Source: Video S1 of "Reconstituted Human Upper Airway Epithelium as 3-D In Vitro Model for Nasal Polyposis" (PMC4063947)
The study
The authors take epithelial cells from human nasal polyps (patients with chronic rhinosinusitis) and from control nasal mucosa, grow them on porous membrane inserts with the upper surface exposed to air (air-liquid interface culture) for 28 days, and follow their differentiation and secretions.

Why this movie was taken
It is a functional check on the living culture, alongside electron microscopy and antibody staining of fixed samples. It shows a nasal polyp culture that the caption calls mature; the exact day, donor and any treatment are not given. It was recorded with an Olympus Fe 5020 camera on a light microscope at 400x. No fluorescent marker or stain is mentioned, so the colours report no labelled molecule. Single panel, with no clock or scale bar in the frames supplied; frame interval and real duration are not stated. The first and last frames look like different fields; the paper does not say whether the view was moved or cut. About half the frames are duplicates.

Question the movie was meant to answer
Are there working cilia in the culture; is there any motion at its surface, where, and of what kind?

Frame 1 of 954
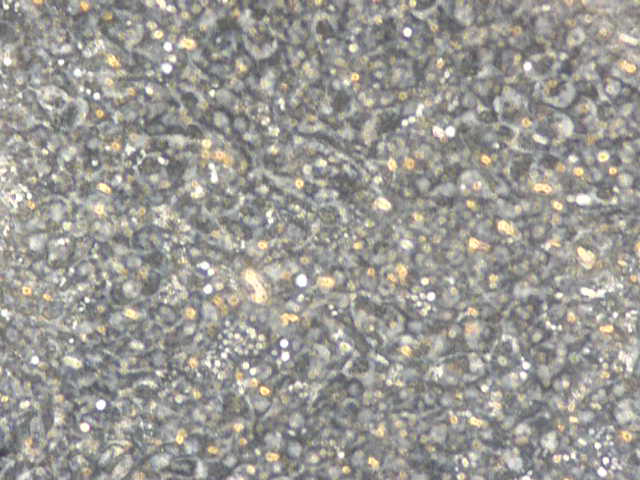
The living tissue here is a rebuilt human airway lining: nasal polyp epithelial cells on a porous membrane, fed from below and exposed to air above. Known from other work, such cultures form a pseudostratified layer in which basal cells anchor and renew the sheet, goblet cells secrete mucins, and ciliated cells each carry up to a few hundred motile cilia. Axonemal dyneins, fuelled by ATP, slide microtubule doublets to bend each cilium, typically around ten times a second, and coordinated beating moves mucus. Working cilia should therefore appear as a fast, rhythmic flicker confined to individual cell tops, while drifting particles would indicate fluid or mucus transport.

The culture now looks like a crowded, continuous layer with no bare gaps, its cell borders hard to trace because cells and surface material overlap in depth. Some cells seem to hold packed clusters of refractile droplets, perhaps secretory granules, vacuoles or lipid, and larger isolated bright spheres may be secreted droplets, rounded cells or debris. The many small ring-like and sometimes fused spots are probably pores of the support membrane. Individual cilia cannot be resolved, so this still frame neither shows nor excludes beating.

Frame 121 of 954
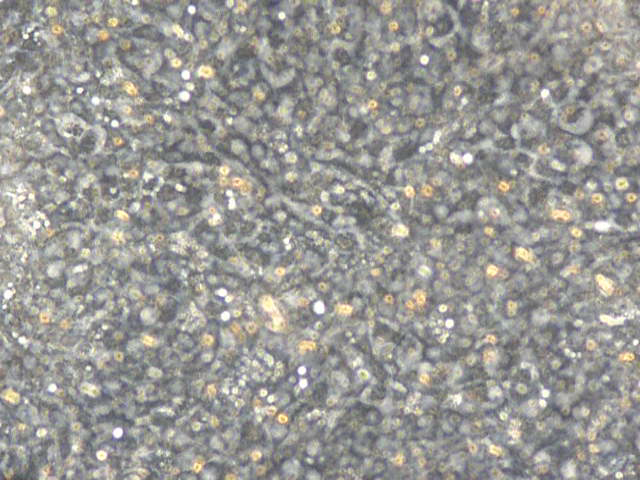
Scattered ciliated cells in this epithelium are probably beating. Once the shared wobble of the view is allowed for, about fifteen to twenty small spots flicker from frame to frame while the cells around them stay constant. The strongest lie on dark, rounded, cell-sized areas whose fine granular texture keeps changing, and the same cells flicker early and late in the interval. Each strong spot has its own preferred rhythm, with a cycle of roughly two and a half to six distinct frames. That is what patches of beating cilia would give; granules jostled at random would have no preferred rhythm. Single cilia are not resolved, and without a frame rate the true frequency is unknown and could be faster than the sampling shows.

The rest of the sheet behaves as one fixed layer. Cells, ring-like spots and bright spheres shift together by the same distance, so the culture or camera was nudged. The spheres keep their places beside the same cells, so they are probably inside cells, stuck to them or held in immobile mucus, and no mucus transport is visible.

The droplet-packed cluster stays too. Its droplets look softer at the end, but so does other fine detail, which fits a focus change better than granule release.

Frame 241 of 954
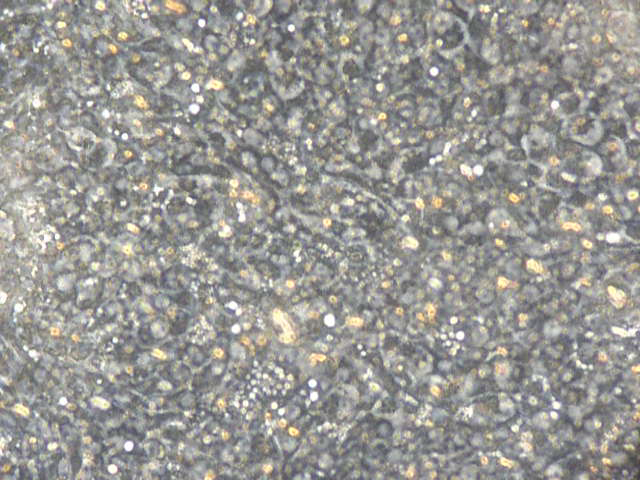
The flickering cells go on beating in the same places: some sixteen to twenty spots, largely those already active, continue through two losses of focus. Several of the strongest also keep the rhythm they had before, each differing from that of the others. Constant position and rhythm make beating cilia on scattered ciliated cells the best explanation, and focus or camera shake an unlikely one, since either would alter neighbouring cells alike.

The epithelium also keeps its droplet stores. The packed cluster that had softened earlier is sharp again, with dozens of separate, similar-sized droplets, and a smaller group near the isolated bright spheres sharpens with it. Both groups blur and return along with fine detail across the sheet, so focus is moving through the culture. Secretion would have emptied the cluster for good, which strengthens the reading that no granules were released. What the droplets contain remains open; their strong refraction would suit lipid or fluid vacuoles at least as well as mucin granules.

The sheet shifts only slightly, as one, and paired spheres stay beside the same cells. The local beating therefore moves no visible particle over this patch: mucus may be absent, free of particles or stuck.

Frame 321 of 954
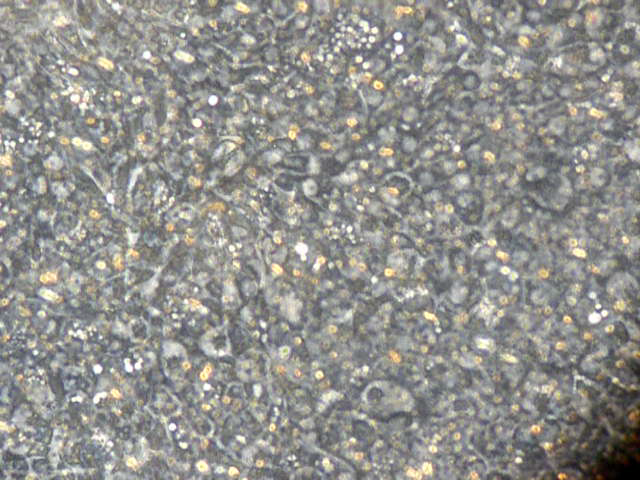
The epithelium is moved under the lens twice, and in the pause between the moves scattered cell-sized spots still flicker. They include cells that were active before the move, and others newly in view, so the probable ciliary beating belongs to particular cells and is carried with them. It covers only a small part of the sheet, as expected if few cells here are ciliated or few have their cilia in focus.

The moves also work as a rough pull test. The droplet-packed cluster and its neighbouring pair of spheres are carried together across the view in an abrupt shift, then again in a sideways one, and keep the same arrangement. Loose particles in thin fluid would probably lag or scatter, so this favours spheres that are inside cells, attached, or held in stiff mucus. Nothing drifts over the cells during the pause.

The neighbouring patch now in view is just as crowded, and droplet-filled spots are scattered rather than uniform, so cells probably differ in storage or vacuolation. One large pale body encloses a ring-like inclusion, perhaps a vacuole. The small rings recur across this patch with similar size and occasional fusion, which remains compatible with membrane pores.

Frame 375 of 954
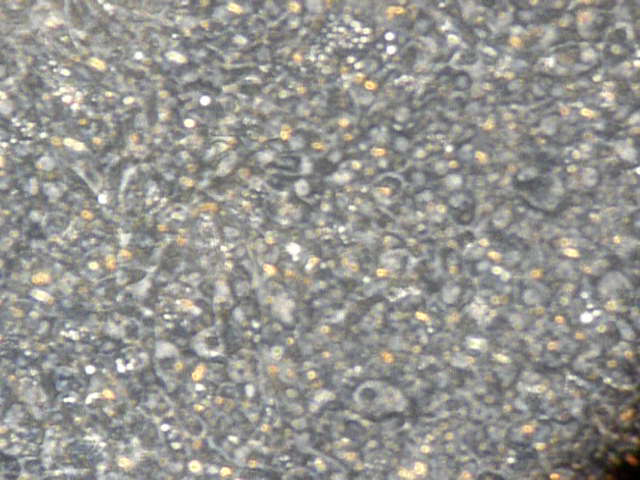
The scattered cells keep flickering in place while the focus passes through the layer and back. Many of the same spots are active before, during and after the excursion, so the probable ciliary beating is not produced by the focus change; a flicker spread over some depth, or a blurred image of it, would remain visible at both settings. The rest of the epithelium stays still.

The packed droplet clusters and cell outlines fade together as focus moves, and a dense, even scatter of small rings takes over beneath crowded and sparse regions alike. An even scatter that ignores cell boundaries would suit membrane pores. However, a pair of solid bright spheres becomes hollow rings in place during the same change, so a ring can simply be a refractile droplet out of focus, and the shape alone does not identify a pore.

When focus returns, the large cluster reappears with the same arrangement, so its droplets were again not released. The sheet then only jogs sideways as a unit, with motion blur at the end, and no mucus drift can be distinguished.

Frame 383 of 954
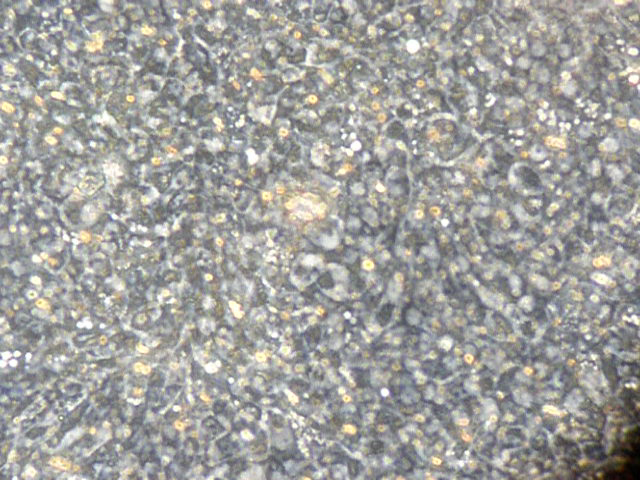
The culture is swept quickly under the lens to a different patch, so this interval shows us more of the epithelium rather than any change in it. Every feature smears along the same line, and the blur would hide any loose mucus or beating. None of the earlier landmark cells can be recognised on arrival, so differences between the two views reflect variation from place to place.

The new patch is just as continuous and crowded, with the same small rings. Several pale bodies curve around a dark, rounded interior, two of them side by side, much like the ring-bearing body seen earlier. They are probably vacuolated or swollen cells, though mucus-filled goblet cells remain possible. Droplet groups here are small and scattered, supporting uneven storage between cells. One larger, irregular bright patch could be a mucus clump, an extruded cell or debris.

The patch has only just come to rest, so its ciliary activity cannot yet be judged.

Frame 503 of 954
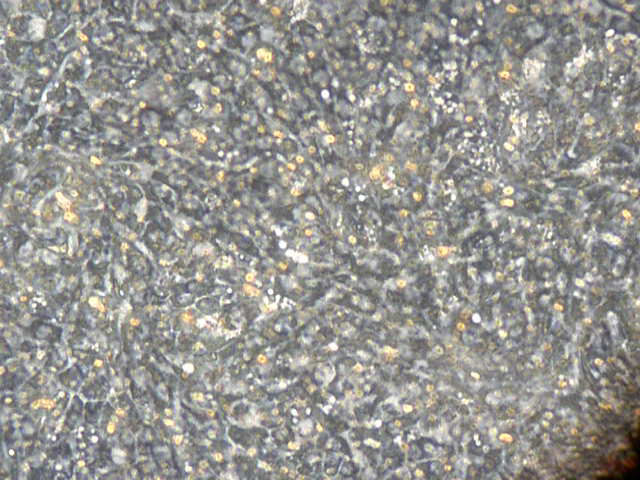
The new patch also holds scattered cells with beating-like flicker. During the rest before the move, about twenty cell-sized spots change quickly between frames against still surroundings, and after the move about ten do so in the adjoining patch. Ciliary activity is therefore probably spread over both areas as separate cells or small groups, not as one continuous beating field.

Between the rests the epithelium is carried under the lens, first slowly and then by a larger step. The irregular bright patch travels with the paired vacuolated bodies and keeps its shape and distance from them until it nears the edge of view. It is therefore anchored, as an extruded cell or stuck mucus would be, and is not free-flowing mucus. No particle drifts over the cells at rest.

The adjoining patch is organised differently. Many cells look narrow and lie in roughly parallel streams, while thin bright lines elsewhere outline a polygonal mesh, probably cell borders. Stretched or less differentiated cells could produce the streams, though folds or overlap could too. Several droplet clusters lie close together here, so storage or vacuolation seems concentrated in neighbourhoods.

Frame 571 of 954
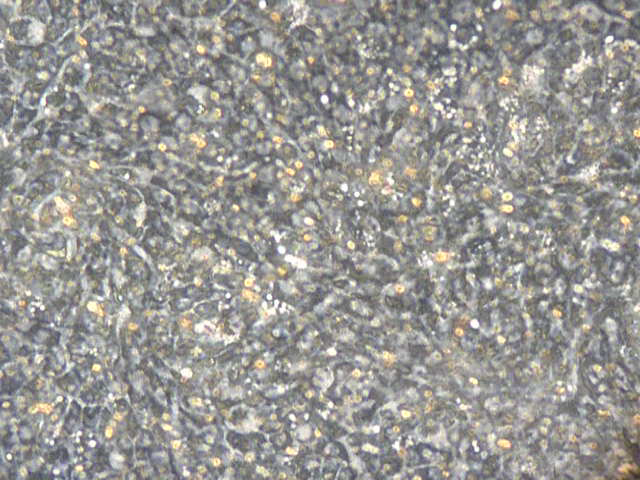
A dozen or so cells in this near-still patch keep flickering in place, the same ones before and after a brief focus change. This steady position supports beating cilia on scattered ciliated cells. Around them the narrow cell streams, droplet clusters and bright spheres keep the same neighbours, so no cell rearrangement, shedding or mucus transport is visible; any fluid moved by the cilia carries no visible particles.

Droplets and the fine polygonal mesh fade during the focus change while small rings dominate, then the same clusters return, so their contents were retained. Parts of the streams persist as broad bands in that plane, so those cells may span some depth or lie at another level of the layer, although defocused shadows could look similar.

The dark corner recedes farther than the cells shift, exposing more cells, so it is probably a shadow or an object at another depth rather than dead or pigmented tissue.

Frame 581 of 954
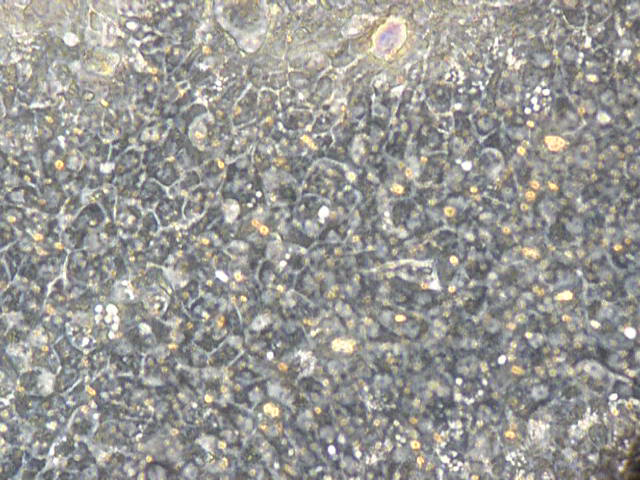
The epithelium is again carried quickly under the lens rather than changing itself. The pale vacuolated body and the neighbouring groups of droplets and granular patches cross most of the view and arrive with their spacing intact. They are therefore held in or on the sheet, even through a fast sweep. The dark corner stays put while the tissue travels, so it belongs to the light path or setup, not to the culture.

The adjoining patch replaces parallel streams with a clearer polygonal mesh. These lines are probably borders between epithelial cells, suggesting a more cobblestone arrangement here, although ridges or mucus strands could contribute. Beyond it lies a hazier, paler zone with a large rounded body and a haloed oval one. This may be thicker tissue or overlying mucus with swollen or shed cells; debris is also possible.

Motion blur hides any beating during the sweep, and the patch has only just settled, so its cilia cannot yet be judged.

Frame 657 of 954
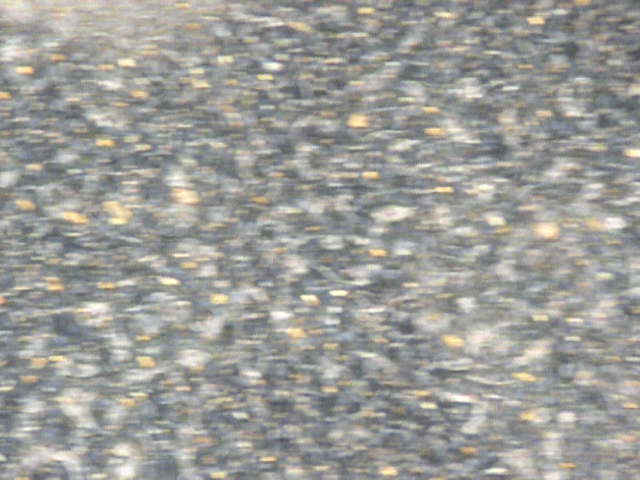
The epithelium shows scattered beating-like flicker in the first two patches seen here. During the initial rest about a dozen small spots, many of them cell-sized, change quickly between frames while the mesh and droplets around them stay still. About the same number do so when the neighbouring patch comes to rest, so ciliated cells are probably dispersed through this mesh-like region too. In the third patch only a few weaker spots stand out in a short view.

Between rests the sheet is swept under the lens. A tight cluster of bright droplets arrives intact beside the same cells, so its contents were neither released nor shaken loose. The pale hazy zone travels with the mesh, which places it in the culture, as thicker tissue or adherent mucus, rather than in the lighting. No particle drifts past the cells at rest.

The mesh of probable cell borders continues across the second patch. In the third, narrow cells fan out and curve around a rounded body in a whorl-like arrangement. They may be crowding around a raised, swollen or extruding cell, although a fold in the sheet could look similar.

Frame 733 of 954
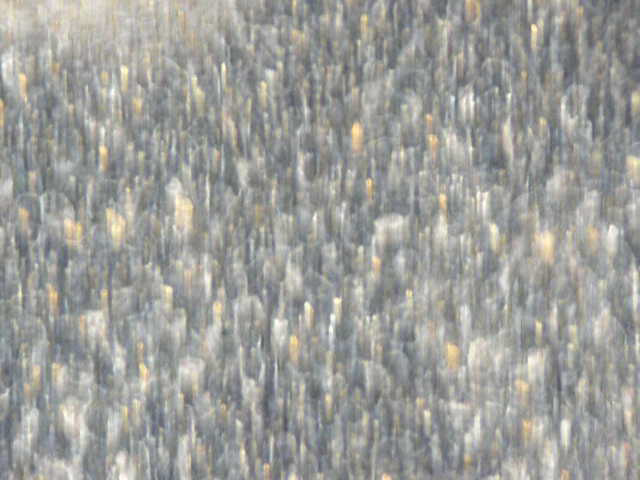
Only a few weak spots flicker in this patch, far fewer than in the regions seen before. Some recur in place during the last steady stretch, and two have a clear rhythm, so a few cilia are probably beating; most cells show none. Ciliated cells may be rarer here, or their cilia may lie out of focus.

The epithelium otherwise holds its arrangement. The mesh of probable cell borders, narrow cells radiating around a pale granular body, and the surrounding droplets return to the same places after a focus excursion. The mesh disappears off focus, so it occupies a thin layer, as apical borders or surface ridges might. Mucus strands remain possible, but they would have to be stationary. A trio of bright droplets sharpens only in the other plane, then fades again; this fits storage at several depths, not new secretion.

Several solid bright spheres again become hollow rings in place as focus changes, so pores and droplets cannot be separated by appearance alone. Nothing drifts before the whole sheet jolts along a new axis, when motion blur would hide any beating.

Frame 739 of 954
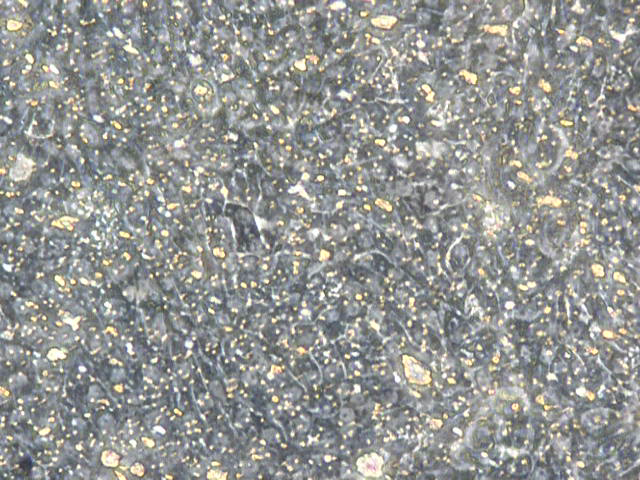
The epithelium shows no activity of its own here; it is swept very fast under the lens and stops on a patch with no recognisable earlier landmarks. A broad pale zone passes on the way, probably thicker tissue or adherent mucus like the hazy region seen before, though the blur leaves this uncertain.

The new patch is again crowded. Thin, bright lines run roughly parallel in one area and curve around rounded bodies elsewhere, probably edges of narrow cells or surface ridges; strands of mucus could look similar. One small, dark, angular area with bright margins may be a fold or a local thin spot in the layer. The dense bright spots range from tiny dots to irregular larger bodies, so droplets, debris and membrane pores are probably mixed.

The sweep hides any beating, and one settled view cannot show flicker or drift, so cilia here remain unjudged.

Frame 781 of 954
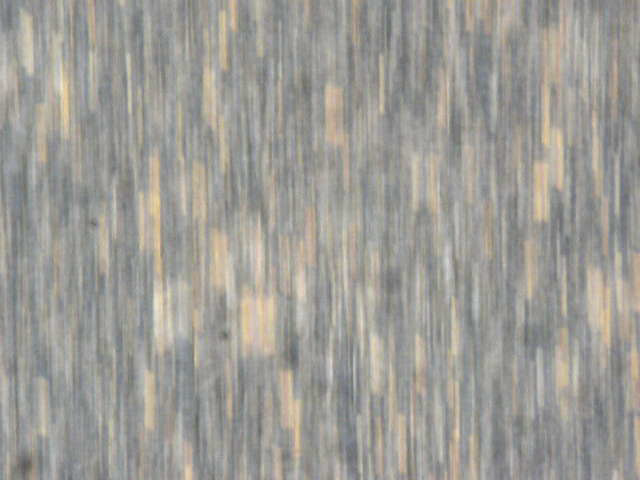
The epithelium shows no activity of its own here beyond being moved under the lens. While the first patch is nearly still, no cell top stands out as a flickering spot, unlike the scattered active cells seen elsewhere in the culture; flicker as strong as theirs should have been detectable. Ciliated cells are therefore probably scarce here, or their cilia lie outside this focal plane. The adjoining patch gives no repeatable flicker either, though its rest is shorter, and nothing drifts in either.

The moves again test attachment. The sheet drifts slowly, then sweeps sideways. A cluster of fine refractile droplets, the body beside it and a pale granular cell cross most of the view with their spacing intact, so they are held in or on the sheet, and the cluster is not dispersed or released. The dark angular area keeps its shape and its neighbouring bright lines during the slow drift, so a fold or thin spot remains likely.

The patch now reached is similarly crowded, with fewer long bright lines and more rounded pale bodies, perhaps swollen or mucus-filled cells. A second sweep, at right angles, draws large and small bright bodies into streaks of similar length. They therefore travel together, which argues against a loose layer sliding over the cells, but this blur would hide beating.

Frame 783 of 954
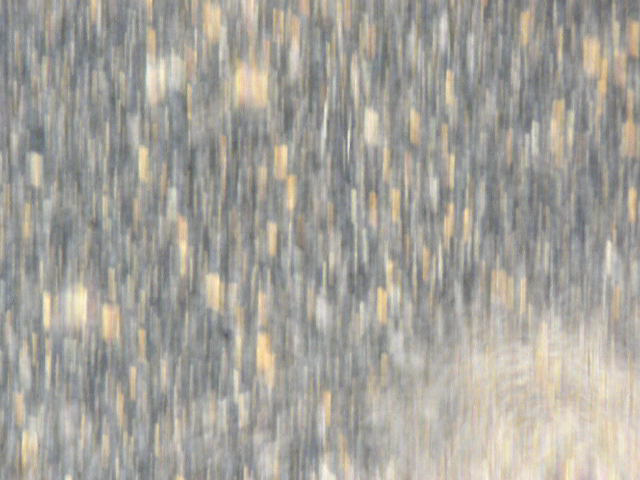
The epithelium is still being carried under the lens, now more slowly, and shows no activity of its own. A broad pale body and the paired body beside it cross about half the view with their spacing intact, and small and large bright bodies again streak by similar lengths. They therefore remain held in or on the sheet, with no sign of a loose mucus layer lagging behind.

A broad, pale, rounded zone is coming into view, with droplets streaking across it. It may be a mound of thicker tissue or adherent mucus, but a fluid meniscus, a trapped bubble or uneven lighting could look similar. Faint curved lines within it stay fairly fine although they run across the direction of travel, which should have smeared anything attached to the cells. They are therefore probably optical fringes or an image artefact, and should not be read as cilia or mucus waves.

Motion blur would still hide beating, so cilia here cannot be judged.

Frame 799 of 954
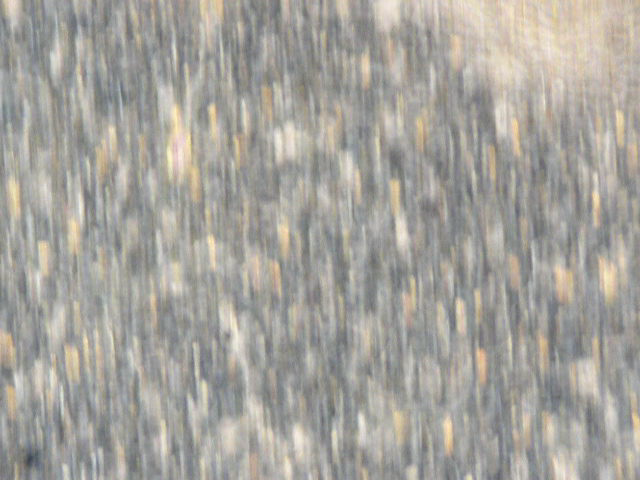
The epithelium rests briefly, then is carried on in the same direction, and the pale zone travels with it. That zone is therefore part of the culture or stuck to it, rather than fixed uneven lighting. At rest it holds finely textured material, small bodies with dark outlines and a large ring-edged body, perhaps a swollen or shed cell or a trapped bubble. Narrow cells or surface ridges run toward it from the surrounding sheet, as if drawn in or crowded around it. A raised mound or blister of epithelium is plausible; a held pool of mucus or fluid could also brighten the area by bending light. A thin spot is less likely but not excluded.

The faint curved lines vanish at rest and reappear during the sweep, supporting the artefact reading.

While the patch is still, droplets and strands keep their places and no cell top shows an established flicker. The pause is too short to separate beating cells from chance variation, so cilia around the pale zone stay unjudged, and the final sweep hides any motion.

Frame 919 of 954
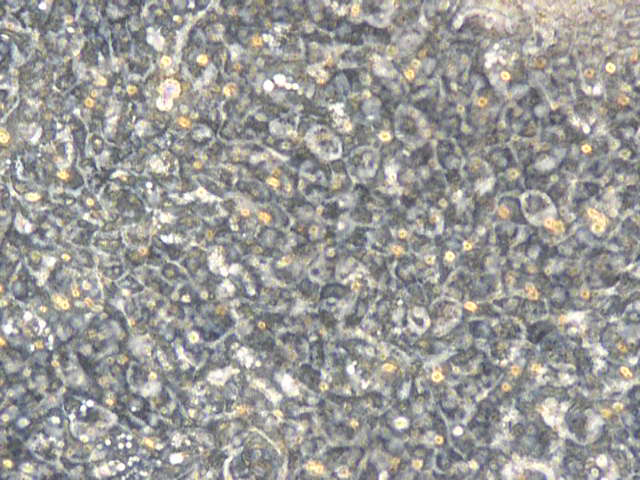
A few cells beside the pale zone show beating-like flicker, and it is seen in more of them after a late focus change. In the sharp view three or four small spots stand out, two of them strongly and with a clear rhythm. Once focus moves, about eight to fourteen do, including the strongest earlier ones, again mostly on dark rounded cell tops. The cilia of these cells probably lie nearer the second plane, so the sparse count in the first view need not mean few ciliated cells.

The epithelium otherwise comes to rest and keeps its arrangement, apart from small shared jolts. Narrow bright lines, oval bodies and droplet groups keep their neighbours, so no secretion, shedding or mucus flow is visible.

As focus changes, many solid bright spots become hollow rings in place while the fine line network fades, then partly returns. Many of the rings could therefore be droplets rather than membrane pores. The lines probably mark a thin layer of cell borders or ridges. Several oval bodies keep their pale rims in both planes, which suits thick, swollen or vacuolated cells spanning some depth, and a short chain of droplets is clearer in the second plane.

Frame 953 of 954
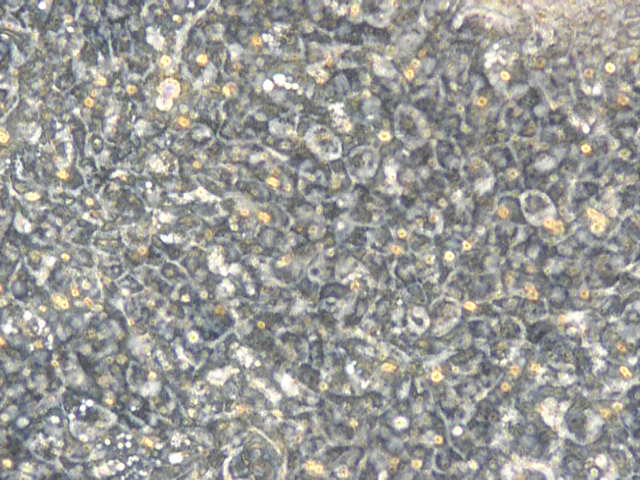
A handful of cells are still flickering in fixed places as the movie ends. The strongest are the same dark cell tops that were active just before, and they stay active through the last jolt while their neighbours remain constant. Beating cilia on scattered ciliated cells remain the best explanation.

The rest of the epithelium ends as it was, with no visible secretion, shedding, rearrangement or surface transport. The oval pale-rimmed cells, the droplet chain and the fine line network keep their neighbours. One small jolt midway carries them all together and back, so it comes from the culture, stage or camera being nudged, not from cells contracting or mucus flowing.

With landmarks this stable, mucus transport over the cells should have shown up as drifting particles. None drift, so mucus here is probably absent, clear of visible particles, or stuck. Isolated beating cells may also push fluid only locally; known from other work, coordinated cilia over a wide area are needed for directed transport, and no such field is seen here.

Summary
The culture rebuilds an airway lining. In comparable cultures, basal cells renew the layer, goblet cells secrete mucus, and ciliated cells move it with dynein-driven cilia powered by ATP. This movie shows a continuous, crowded epithelium whose arrangement did not change, but in which scattered cells flicker rapidly in place, probably because their cilia beat. The larger motion is the whole sheet shifting in view, or focus passing through it.

During frames 1–375 one neighbourhood was followed through two moves. About fifteen to twenty cell-sized spots flickered at the same cells from stretch to stretch, while packed droplets blurred and sharpened but were not released. A sweep (375–383) and slower moves revealed narrow cell streams by 503, and a polygonal mesh, probably cell borders, by 581; roughly ten to twenty flickering spots appeared in each of these views. Few were seen at 639–729, where narrow cells curved around rounded bodies, and none at 741–757. Sweeps around 733–799 led to a pale zone travelling with the sheet, probably thicker tissue or held mucus. Beside it (799–953) a few cells flickered, and more after a focus change. Solid spheres turn into rings off focus, so membrane pores and droplets remain mixed.

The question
Working cilia are very probably present. The flicker is confined to small spots, many on dark rounded cell tops, scattered singly or in small groups. In the first patch it recurs at the same cells across several focus changes, and the strongest spots keep their own rhythms, with cycles of about two and a half to six distinct frames. Random granule motion or camera shake would not give this. Single cilia are not resolved, and with no frame rate the beat frequency is unknown and may be undersampled. Nasal cultures elsewhere beat at 5–17 Hz at 37 °C (PMC12193728). Flickering spots covered only about 1–2.5% of the clearer views, a minimum that depends on focus and threshold.

No directed surface transport is visible: nothing drifted past stable cells in the resting stretches, including 1–269, 489–569 and 807–953. Particle-free fluid could still move unseen.

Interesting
Flickering cells are sparse and uneven, and their rhythms differ. They may be isolated ciliated cells that cannot transport mucus together. I am fairly sure of the scatter, less sure it reflects ciliated-cell density, because focus changed the count (849–899). High-speed recording with acetylated tubulin staining and tracer beads would test this, with control cultures alongside.

Droplet clusters are unevenly distributed (frames 1, 503 and 581) and persisted through focus changes. They could mark lipid storage, vacuolation or mucin retention. I am confident about the patchiness but not the contents. Neutral-lipid dye, MUC5AC staining and an ATP secretion challenge could separate these.

The pale zone (783–953) could be a mound or blister over trapped fluid, or adherent mucus. That it belongs to the culture is fairly sure; its nature is not. Confocal cross-sections, gentle washing to remove mucus, and ion-transport inhibitors to test for fluid-driven swelling would help.

